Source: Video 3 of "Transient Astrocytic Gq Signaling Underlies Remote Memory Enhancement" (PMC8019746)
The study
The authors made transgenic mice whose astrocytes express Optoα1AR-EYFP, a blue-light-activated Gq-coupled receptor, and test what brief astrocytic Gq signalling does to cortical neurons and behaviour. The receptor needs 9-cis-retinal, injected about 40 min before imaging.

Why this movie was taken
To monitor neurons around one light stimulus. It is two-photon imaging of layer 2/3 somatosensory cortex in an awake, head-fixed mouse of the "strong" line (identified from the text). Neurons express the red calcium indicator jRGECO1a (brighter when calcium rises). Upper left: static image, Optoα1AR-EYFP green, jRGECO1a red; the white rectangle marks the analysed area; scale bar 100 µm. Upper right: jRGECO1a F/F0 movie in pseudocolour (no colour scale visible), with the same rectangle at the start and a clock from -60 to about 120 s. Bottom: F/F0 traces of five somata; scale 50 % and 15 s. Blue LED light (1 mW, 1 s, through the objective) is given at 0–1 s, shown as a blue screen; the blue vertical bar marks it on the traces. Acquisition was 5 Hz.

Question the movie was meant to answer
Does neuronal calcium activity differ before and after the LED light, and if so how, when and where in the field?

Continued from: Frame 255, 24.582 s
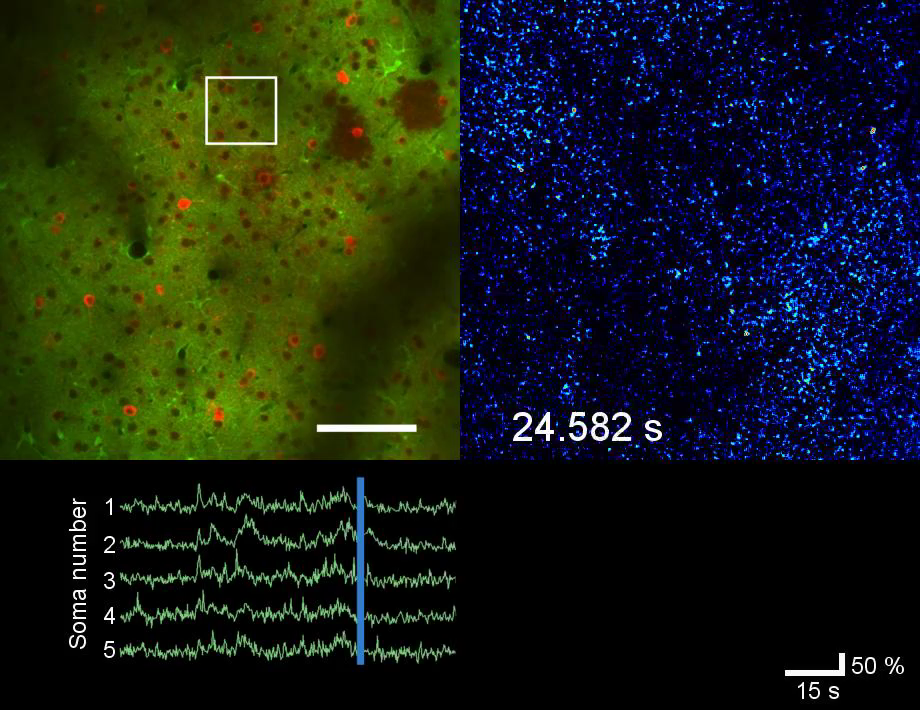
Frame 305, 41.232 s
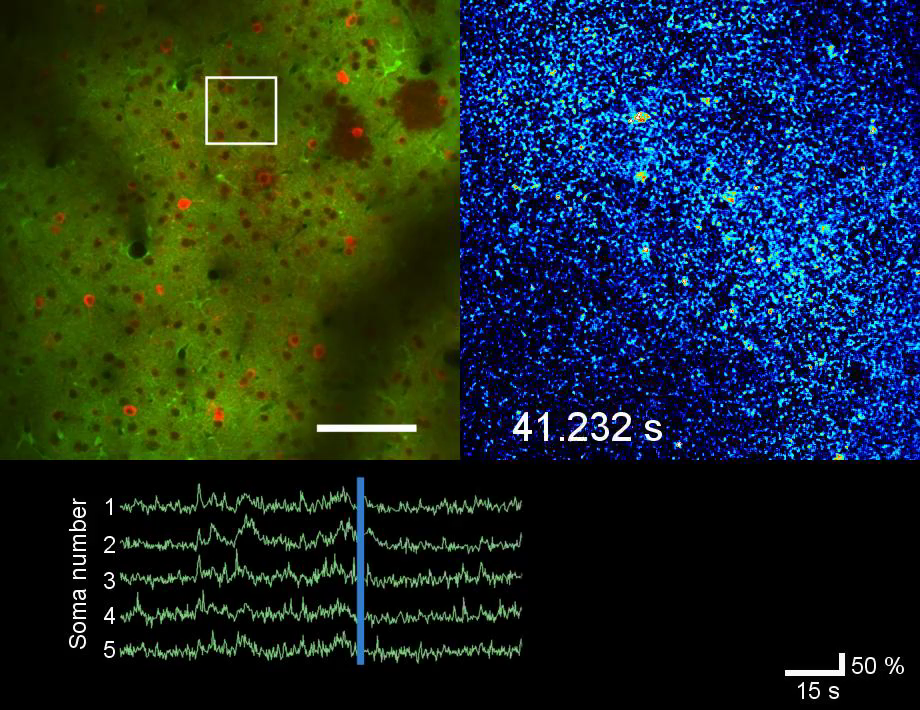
Shared activity returns piecemeal through this interval, as if a temporary restraint were loosening from about 27 s. A diffuse rise peaks at 26.9 s, with somata 3 and 4 up by about 35 %, and is gone by 28.9 s. At 31.2 s neuropil around the EYFP-poor patches lights up together with several cell bodies, and soma 3 rises by about 35 %. This is the strongest shared event since the flash so far, though still below most pre-light bursts. Its place matches the regional bias seen before light, so it need not mean that tissue poor in receptor recovers first.

From 32.9 to 38.6 s different isolated neurons flare in turn against mostly quiet neuropil, and a further weak diffuse rise follows at 39.6 s. These cells can fire, so shared recruitment appears more reduced than excitability itself.

By 41.2 s jRGECO1a rises in a broad band that includes the analysed square, with several somata, two of them beside the square, while the five traces turn up only modestly. In the companion recording under the same light, astrocytic calcium fell by half at about 20 s and was low by 40 s, so recovery now would fit, but renewed arousal or tissue shift could also explain it.

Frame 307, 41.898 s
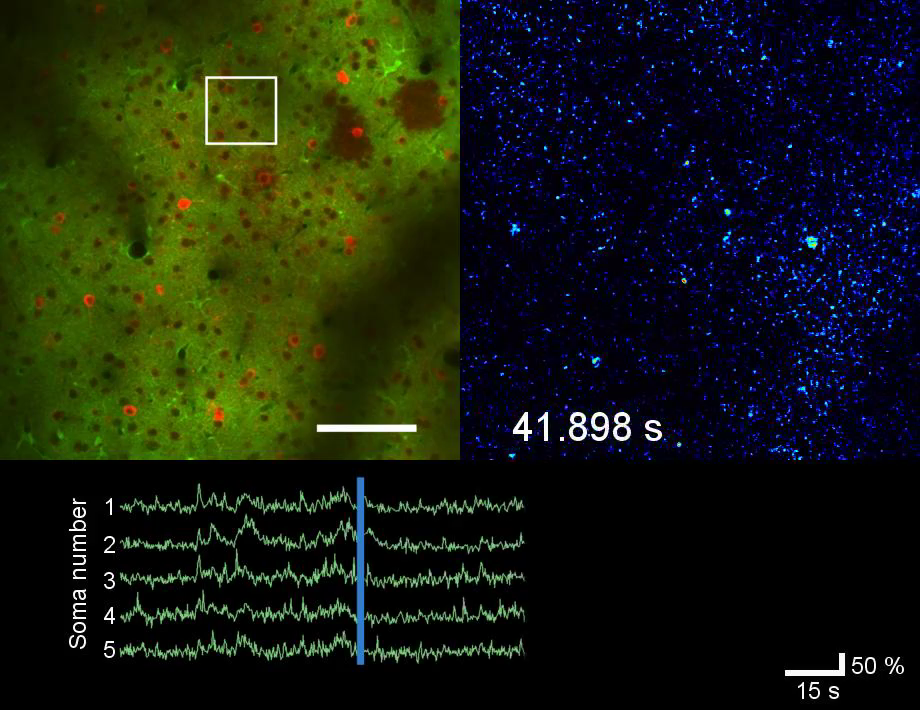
The network's shared activity stops almost at once, so the event at 41.2 s was a brief burst and not a lasting recovery. Neuropil calcium drops sharply by 41.6 s and is near baseline over most of the field by 41.9 s, as shared input probably ends and axons and dendrites clear their calcium. So fast a fall is still within published jRGECO1a half-decay times of 0.1–0.4 s (PMC6181368); tissue shifting back into focus may contribute but is not required.

The two active neurons beside the analysed square fade in turn, one by 41.6 s and the other by 41.9 s. Three somata elsewhere become distinct as the background clears, the clearest being a strongly labelled one on the side of the EYFP-poor patches; they probably fired late or were masked. The five traces stay near baseline. The network can still produce a subsecond burst, but whether its pre-light clusters return remains open.

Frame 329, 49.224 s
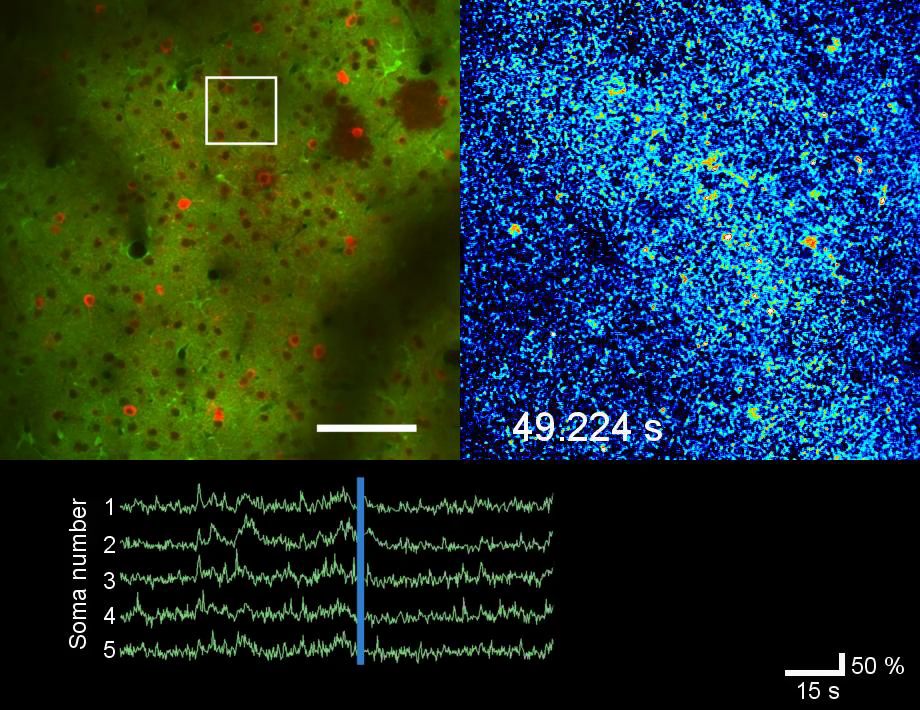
The cortical network builds its most extensive shared event since the flash, in two steps, so broad recruitment is possible again by about 49 s. After near silence at 43.2 s, a weak rise on the side with the EYFP-poor patches and the poorly labelled zone fades within about a second. Silence then holds until 46.9 s. A brief burst peaks at 47.6 s with a few somata around the analysed square and partly subsides by 47.9 s; jRGECO1a then climbs again to a higher level, and by 49.2 s a broad band runs through the square and centre. Repeated recruitment over about 2 s resembles the longer pre-light bursts and is harder to explain by one brief tissue shift.

The strongly labelled soma that had faded after 41.9 s lights up again, probably from new firing. All five traces turn upward together, but only by roughly 20–30 %. Fading astrocytic influence or renewed arousal could both explain this.

The tissue around the EYFP-poor patches takes part but no longer leads, unlike at 31.2 s, so the regional bias is not fixed and probably does not reflect missing receptor.

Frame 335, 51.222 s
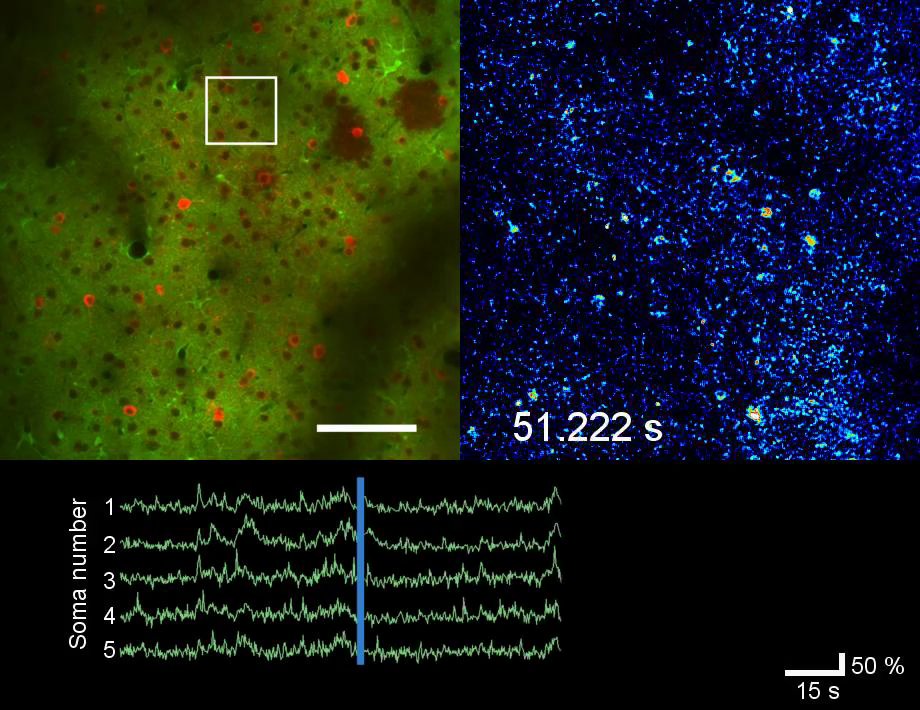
The cortical network now completes its first burst since the flash on the scale of those before light, so by about 50 s any restraint by astrocytic Gq signalling has largely lifted here, at least briefly. Neuropil calcium peaks near 49.9 s, having spread toward the EYFP-poor patches, then declines over about 1 s, leaving a weak remnant on one side by 51.2 s. That graded fall fits calcium clearance and jRGECO1a decay better than an abrupt focus shift.

All five somata take part: soma 3 rises by roughly 75 %, the others by about 35–55 %, and all fall back. The modest rises I described at 49.2 s were only the onset.

Other neurons are recruited late and outlast the shared input. Several central somata become distinct around 50.2 s, one with a thin process, probably a dendrite, visible at 50.9 s; another, far from the square, saturates near 49.9 s and stays active. One burst cannot separate fading Gq influence from renewed arousal.

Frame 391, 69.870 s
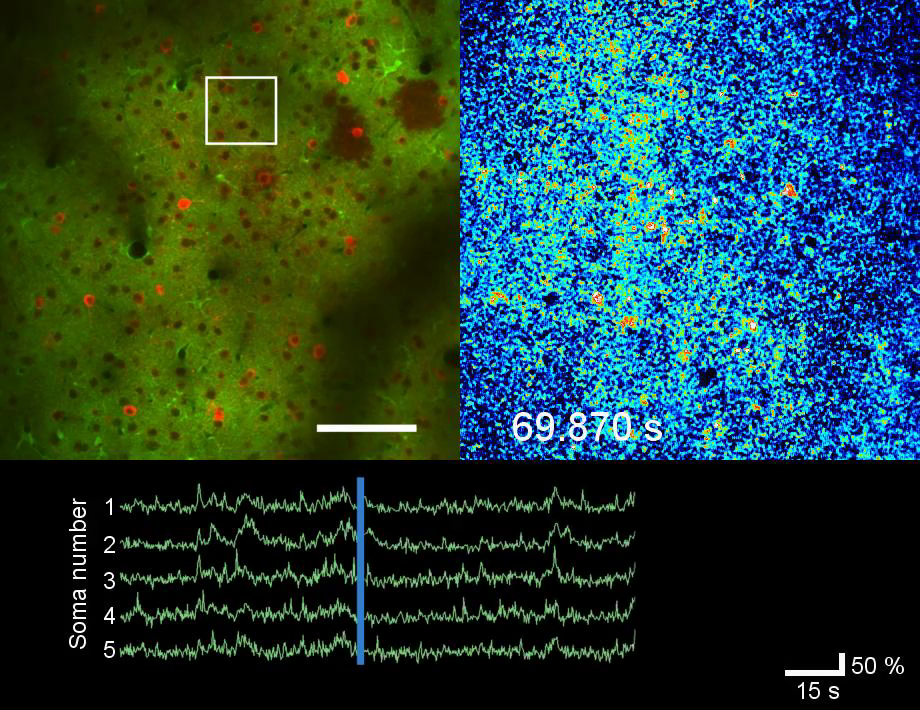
The cortical network drops back into deep quiet after its 50 s burst, then builds from about 68 s into its most widespread activity since the flash. A weaker shared rise lingers to 54.2 s, and soma 2 makes a second bump of about 45 % near 53 s. From 55 to 65 s neuropil calcium is almost absent while single neurons flare in turn and soma 1 rises alone by nearly 40 % near 57 s, so cells could fire without the population being recruited. A weak shared rise at 65.2 s, with four of the five somata up by about 25–30 %, ends this lull of roughly 10 s. It comes so long after the flash that it need not reflect continued Gq suppression.

Two neurons are strongly active by 68.2 s as the diffuse signal starts to climb. At 69.9 s jRGECO1a covers most of the field, strongest in a band through the analysed square and weaker around the EYFP-poor patches. The five somata turn upward together, by roughly 25–40 % so far. Renewed shared input, perhaps with arousal or movement, is probable, and the gradual build-up supports it, but three strongly labelled somata fall below their surroundings, so tissue displacement probably inflates the final jump.

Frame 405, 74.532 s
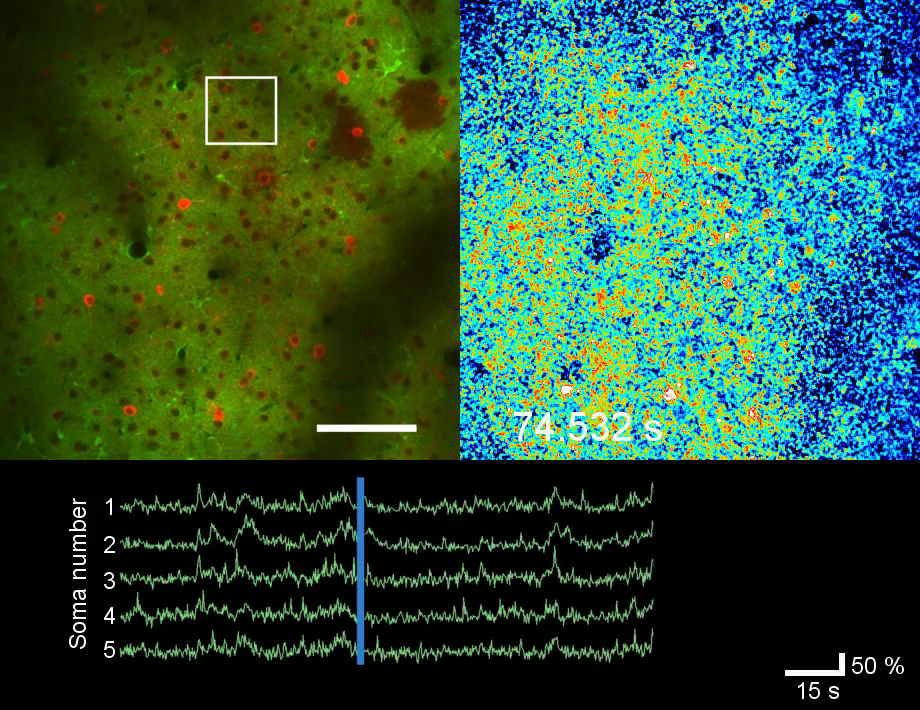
The cortical network drops its 69.9 s event within about 0.7 s, then rebuilds shared activity into a stronger one, giving its first closely spaced large bursts since the flash. By 70.5 s only scattered somata remain, and from 71.5 to 72.2 s the neuropil is almost silent. Weak diffuse calcium returns at 72.9 s and persists for at least a second before surging across nearly the whole field, except its more poorly labelled side, by 74.5 s. One central neuron active at 70.5 s falls silent, then lights up again with this weak phase, probably from renewed firing.

All five somata rise together, by roughly 40–55 %, with the square fully involved. The cluster resembles pre-light activity, so any Gq restraint seems weak by now, though renewed arousal could explain it equally well.

The slow onset favours real shared input, but the final jump is abrupt, and at least one strongly labelled soma falls below its surroundings, so displacement probably still adds to it. The dark zone at a vessel also enlarges, as before light.

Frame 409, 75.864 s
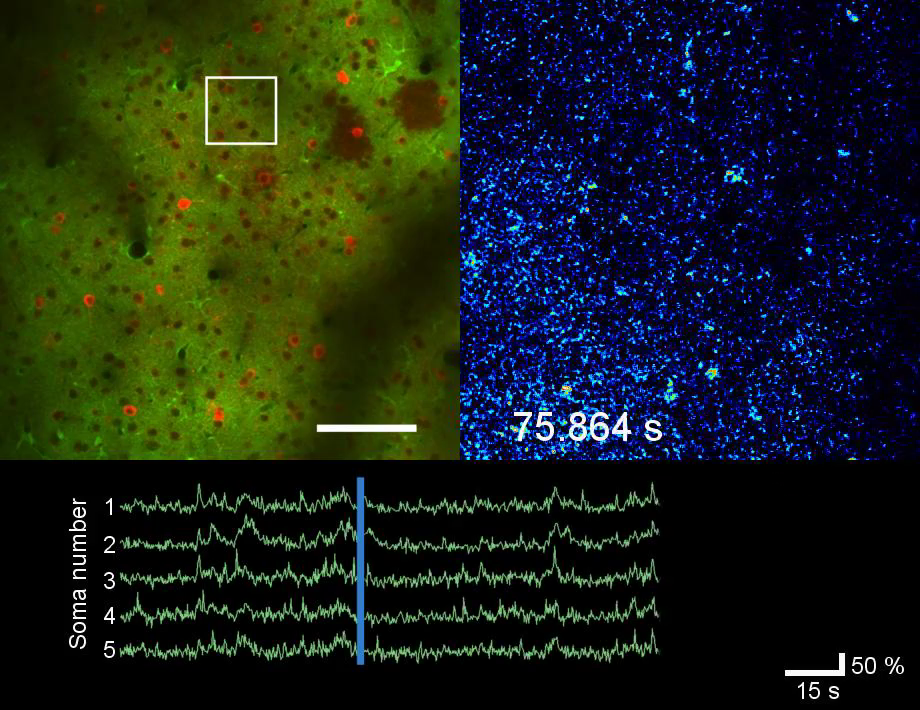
The cortical network ends its second closely spaced burst within about 1.3 s, as the shared input probably stops. Neuropil calcium drops most steeply in the first third of a second, then declines in smaller steps, leaving only a weak remnant on the side away from the EYFP-poor patches by 75.9 s. The tail fits calcium clearance and jRGECO1a decay, while the abrupt first step could still include tissue settling back into focus. All five somata fall with it, soma 2 less completely than the others.

Individual neurons follow their own course. Of three far from the square that were strongly active in the burst, one fades gradually, one loses its signal after 75.5 s and one persists weakly. Two other somata, one of them central, become distinct only at 75.2 s and outlast the neuropil signal. The central one probably fired late, since it was not evident at 74.9 s despite the already reduced background. Such fast collapse and late firing also occurred before light, so they show no lasting Gq effect.

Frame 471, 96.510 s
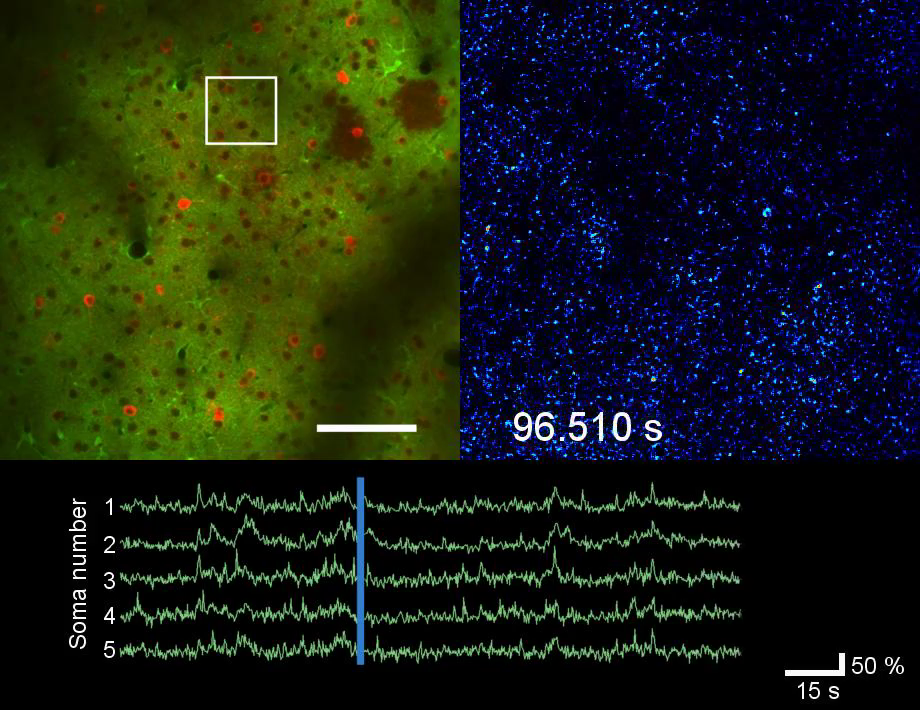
The cortical network settles into a low-activity phase after one more regional burst, so long quiet spells can also occur well after the flash. At 79.5 s neuropil calcium surges on the side away from the EYFP-poor patches, with several somata and soma 2 up by nearly 30 %, and has mostly faded by 81 s. Until 96.5 s only weak rises follow, the clearest at 87–88 s, when soma 1 rises by about 35 %; the other traces stay near baseline apart from small bumps. The residual signal on that far side stays somewhat above its earlier floor, which may be slow focus drift.

Single neurons still fire: one outside the analysed square is bright at 79.2 s, faint by 82.9 s and weakly active again from 93.2 s. A thin active streak near the square at 79.2 s is probably a dendrite.

This lull of about 16 s shows that absence of large bursts alone does not prove Gq suppression. It is shallower than the quiet just after light, however: weak neuropil signal persists and the somata do not sink below their pre-light quiet level together. Low arousal could produce it, though a late astrocytic effect cannot be excluded.

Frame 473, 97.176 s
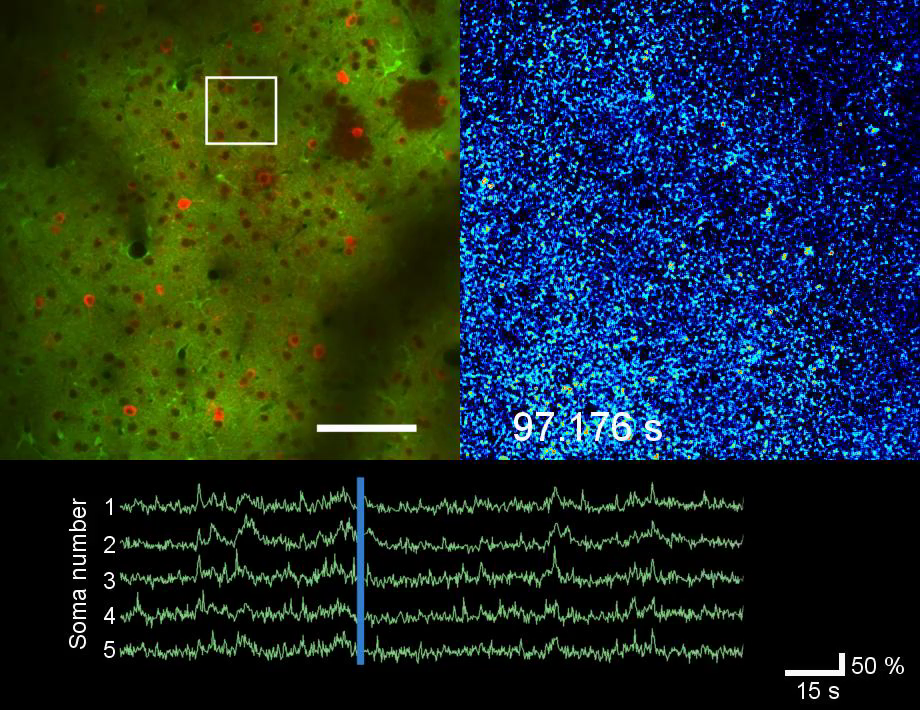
The cortical network breaks its roughly 16 s lull with an abrupt diffuse rise, probably the start of another shared event. Neuropil calcium is still near baseline at 96.8 s, then jRGECO1a increases over most of the field by 97.2 s, strongest on the side away from the EYFP-poor patches and weakest around them. The analysed square takes part only moderately.

Few cell bodies join so far. One strongly labelled soma becomes modestly active, the neuron weakly active at 96.5 s has already faded, and the five traces stay near baseline. Shared input may therefore be reaching axons and dendrites before it makes many somata fire, as in some earlier bursts. Such a sudden rise with so little somatic activity could also come from tissue displacement, although no strongly labelled soma clearly drops below its surroundings.

The rise comes so late after the flash that arousal or movement is a likelier trigger than Optoα1AR.

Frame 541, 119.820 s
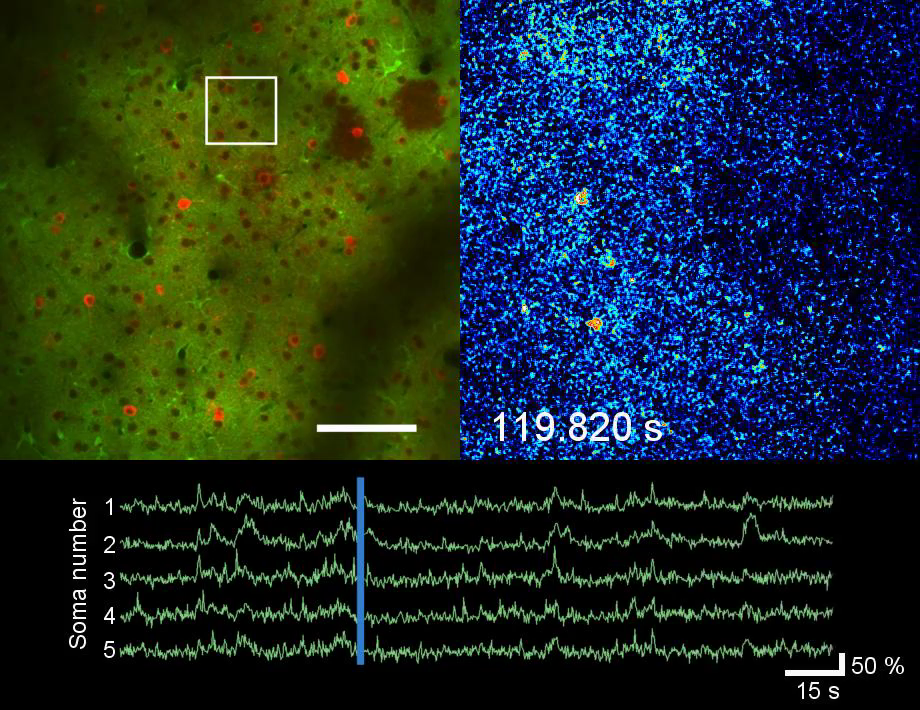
The cortical network turns the rise at 97.2 s into a genuine shared event, produces a series of smaller ones, and starts another just as the recording ends. Soma 2 climbs by about 70 % and stays raised for roughly 3 s, somata 1, 4 and 5 rise by about 25–30 %, and soma 3 less, so displacement alone no longer explains that rise. The dark zone around a vessel again widens about a second into the burst. By 100.8 s neuropil calcium has largely cleared, while a neuron beside the square, probably with a dendrite, and two neighbours remain active.

Smaller bursts follow at 103.2, 105.5, 107.2 and 110.5 s. The first two are strongest away from the EYFP-poor patches, while the later two spread more widely; soma 2 rises by about 35 % at 105.6 and 107.1 s, with somata 4 and 5 joining at 107 s. From 113 to 119 s activity is weak. At 119.8 s jRGECO1a rises on the side away from the patches with three strongly active somata, but the five somata barely respond, so recruitment is regional.

Shared bursts are now frequent again, although most are smaller than before light. A Gq effect lasting tens of seconds would fit the early quiet, but so would falling arousal; one trial without a receptor-negative control cannot decide.

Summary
Cortical layer 2/3 neurons fire sparsely and are recruited together by shared input, seen as diffuse neuropil jRGECO1a signal. Astrocytes surround them with Optoα1AR-bearing processes. Light should drive Gq, IP3 and calcium release there, which this movie does not measure. In a companion recording with the same 1 mW, 1 s light, calcium rose in receptor-bearing astrocytes from about 2.5 s, was widespread by 5 s, reached receptor-negative astrocytes by 10–20 s and was low by 40 s.

The network was fairly quiet until about -41 s, apart from a burst near -55 s. Bursts then recurred every few seconds, large from -40 to -27 s and from -10 to -2 s, smaller between. Activity was already falling before the flash at 0–1 s. A weak regional rise near 2 s faded by about 4 s, and from 5 to 15 s the field showed its deepest quiet. Weak rises at 15.6, 21.9 and 26.9 s, a regional burst at 31.2 s and a brief burst at 41.2 s preceded full recruitment near 50 s and at 70–75 s. Long lulls followed at 55–65 and 81–97 s, then a burst at 97–100 s and several smaller ones. Abrupt diffuse changes may include tissue displacement.

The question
Largely answered for this trial: neuronal calcium activity fell rapidly after light, across the whole field, the EYFP-poor patches included. By 5 s shared signal was below any pre-light pause. From 5 to 15 s the five somata averaged about 4–5 % below their quiet pre-light level; the quietest pre-light 10 s averaged about 1 % below it. Strong shared bursts fell from 14 in the 40 s before light to one in the 40 s after. Recovery was gradual from about 16 to 50 s. No fast excitation followed. Temporary inhibition through astrocytic Gq signalling is the reading I favour, because the quiet sets in and lifts on roughly the timescale of the astrocytic calcium signal. Cause is not proven: quieting began before the flash, burst-poor spells also occurred before -41 s and at 81–97 s, and bleaching or blue-light effects on jRGECO1a could shift the level. Repeated trials and receptor-negative, light-only controls are needed.

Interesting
1. Isolated neurons kept firing in the post-light quiet (13–17 s, 33–39 s) while neuropil stayed nearly silent. Astrocytes may weaken shared synaptic drive more than excitability: in other work noradrenaline acting on astrocytes suppressed synapses through ATP-derived adenosine and A1 receptors (PMC11142048). Confidence is low to moderate, since pre-light pauses look similar. Test with an A1 antagonist, glutamate imaging and whole-cell recording.

2. The EYFP-poor patches went as quiet as receptor-rich tissue at 5–15 s, so neurons need not sit beside receptor-bearing processes to be affected. Diffusible adenosine, reduced long-range input or calcium spreading into receptor-negative astrocytes, as in the companion recording, could explain this; the patches are therefore not a clean internal control. Burst location also shifted from the patch side toward the opposite side late in the movie, perhaps through changing input or focus drift. Confidence is moderate for the shared quiet and low for its cause. Test with patterned light and sparse receptor expression.

3. The dark zone around one penetrating vessel widened about a second into each long burst and outlasted the neuropil signal, before light and again near 50, 74 and 99 s. The repeated lag favours activity-coupled dilation over random displacement. In another study of mice with astrocytic Optoα1AR, light did not visibly dilate arterioles while sensory stimulation did (PMC10487464), so neuronal drive or arousal is the likelier cause. Confidence is moderate. Test with a plasma dye, fast volumetric imaging, and pupil and whisker tracking.

